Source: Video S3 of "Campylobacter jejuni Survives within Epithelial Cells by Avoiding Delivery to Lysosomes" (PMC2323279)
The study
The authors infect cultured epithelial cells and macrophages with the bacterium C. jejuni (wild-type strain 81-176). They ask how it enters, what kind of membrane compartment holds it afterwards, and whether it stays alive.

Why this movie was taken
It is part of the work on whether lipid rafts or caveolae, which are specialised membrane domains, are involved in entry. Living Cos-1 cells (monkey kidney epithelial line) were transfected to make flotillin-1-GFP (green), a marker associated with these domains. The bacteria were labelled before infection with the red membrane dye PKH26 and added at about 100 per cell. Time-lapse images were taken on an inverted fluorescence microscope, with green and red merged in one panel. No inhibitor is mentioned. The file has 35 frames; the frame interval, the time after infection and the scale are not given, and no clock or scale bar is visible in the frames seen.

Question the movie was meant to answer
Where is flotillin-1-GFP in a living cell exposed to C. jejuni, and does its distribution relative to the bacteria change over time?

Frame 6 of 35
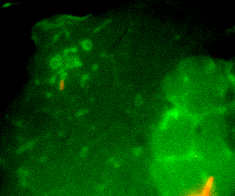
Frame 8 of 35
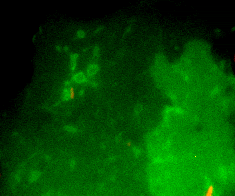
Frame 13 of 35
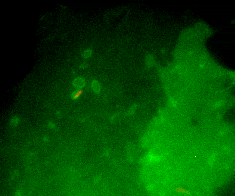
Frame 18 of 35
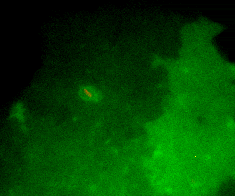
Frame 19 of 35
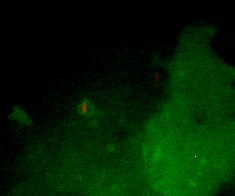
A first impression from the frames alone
The bacterium moves from a tight flotillin-1 oval into a larger, previously empty flotillin-1 vacuole within one frame interval. Seen: in frame 13 the PKH26 rod lies in or against a small flotillin-1 oval that touches a round, rimmed compartment with no rod inside. In frame 14 the small oval is gone and the rod lies inside the round rim, where it stays. Inference: the bacterial vacuole fused with a flotillin-1 endosome or macropinosome, so a full flotillin-1 rim was acquired after uptake rather than only at entry. Established: C. jejuni vacuoles in epithelial cells are reported to diverge from the standard endocytic pathway, so the identity and timing of such a partner matter. Overlap in one focal plane is the main alternative, but it must persist while the rod moves with the compartment through frames 14 to 17.

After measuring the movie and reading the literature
Bacterium's compartment merges with an empty host vesicle
In one event, a Campylobacter in a snug flotillin-1 pocket appears in the next frame inside a neighbouring, previously empty flotillin-1 vesicle and then travels with it; the authors already report such vesicle fusion for this movie.

After entry, C. jejuni sits in a membrane compartment, and what that compartment merges with bears on its fate. Proof of fusion would need a fluid tracer, 3D data and an outside-only stain; none exists in these files. What follows concerns one event in one cell.

In frames 10-13 a bacterium near the cell margin lies in a small flotillin-1 oval, with several empty flotillin-1-rimmed vesicles nearby. In frame 13 the oval touches one; in frame 14 one larger rim surrounds the bacterium. Video S4 is the green channel of the same recording, so rims could be measured without the red overlay. The oval (101 px) and round vesicle (159 px) become one outline of 230 px, with 85% of the parents' summed signal while a bystander keeps 89%. The bacterium stays inside that rim in all 22 later frames and follows it over 42 px in frames 14-31. The rim stays brighter, relative to the bystander, than the round vesicle alone in four of four frames.

Some measurements pull the other way. Area and signal sag in frames 15-16, and at frame 16 the outline is nearly the size of the round parent alone. Lasting enlargement of that vesicle is not shown, though the bacterium has more room than in its oval. The bacterium seems to turn more freely afterwards, but one later window is nearly as steady. A second red rod shows no merger. I put fusion at about 80%. Flotillin-1 was already on the oval beforehand, so the merger did not first confer it.

Video S1, with the PI3P probe PX-GFP, shows a comparable event that my first pass missed: a vesicle rests against the bacterium in frames 11-19 and is gone at frame 20, when the marker on the bacterium jumps and the local total is roughly kept. There the vacuole ends tight, not roomy. This supports vesicle merger, with another marker, but not enlargement.

The source paper already states that empty flotillin-1-GFP vesicles appear after internalization and that some fuse with the nascent vacuole, citing Videos S3 and S4. Figures 5, 7, 9 and S7 do not show the fusion; Figure S3 would not display. The nearest contrast is Shigella, where similar vesicles touch the vacuole but evidence argues against fusion. What is left as new is measurement, and a tentative fusion reading of S1. The event is real and sensibly read, partner and mixing remain untested, and novelty is low.

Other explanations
1) Overlap in projection, about 10%. For: widefield, no z; at frame 16 the area equals the round vesicle alone. Against: one rim, no separation in 22 frames, shared 42 px journey. 2) Docking, wrapping or engulfment without mixing, about 6%. For: optics cannot resolve two membranes. Against: no inner oval in S4, and the rod swings within the rim. 3) The bacterium was in an unsealed pocket and entered an open invagination, about 3%. For: no outside stain. Against: it moves with its flotillin oval in frames 10-13. 4) Codec, drift or splice artefact, under 1%: drift 0.4 px or less, normal frame difference, and S4 shows the same change.

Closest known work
PMC2323279 (opened): same movie, same claim; what is left is only measurement. PMC4868309 (opened at passages): Shigella in epithelial cells is surrounded by macropinosome-like vesicles touching its vacuole, but the evidence argues against fusion; similar geometry, opposite outcome, other bacterium. PMC3557275 (opened at passages): C. jejuni in CD63/Lamp-1 vacuoles at 5 h in polarized Caco-2; no fusion event in passages found. PMC10027602 (review, passages): cites Watson and Galan for the vacuole; no flotillin vesicle fusion found. PMC12492975 (search words gave no match): Salmonella vacuole fission. PMC7485983 (search opening only): Shigella vacuole-macropinosome contacts.

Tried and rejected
Single-threshold outlines on S3 merged touching vesicles; replaced by watershed on S4. First aperture sums counted shared pixels; redone with a union mask. A circular rim-radius fit failed, sticking at its lower bound in most frames, and is not used. Rod freedom: axial R 0.97 in frames 10-13 and 0.22 in 14-31, random-draw P 0.005, but frames are serially dependent and one later 4-frame window reaches 0.92; the 'freer rod' claim is dropped to suggestive, and S1 ends tight around its bacterium, against any general enlargement. Step correlation (0.90, 0.94) is descriptive since outlines contain the rod. Second S3 merger, frames 17-19: frame-18 signal 10810 exceeds the parents' 8934, and brightness steps at 19, so probable only. A second red rod (B) in S3 has little flotillin around it (-5 to 10 grey levels against 11 to 26 for the first) and shows no merger; it lies beside a bright cell region that makes its background unreliable.

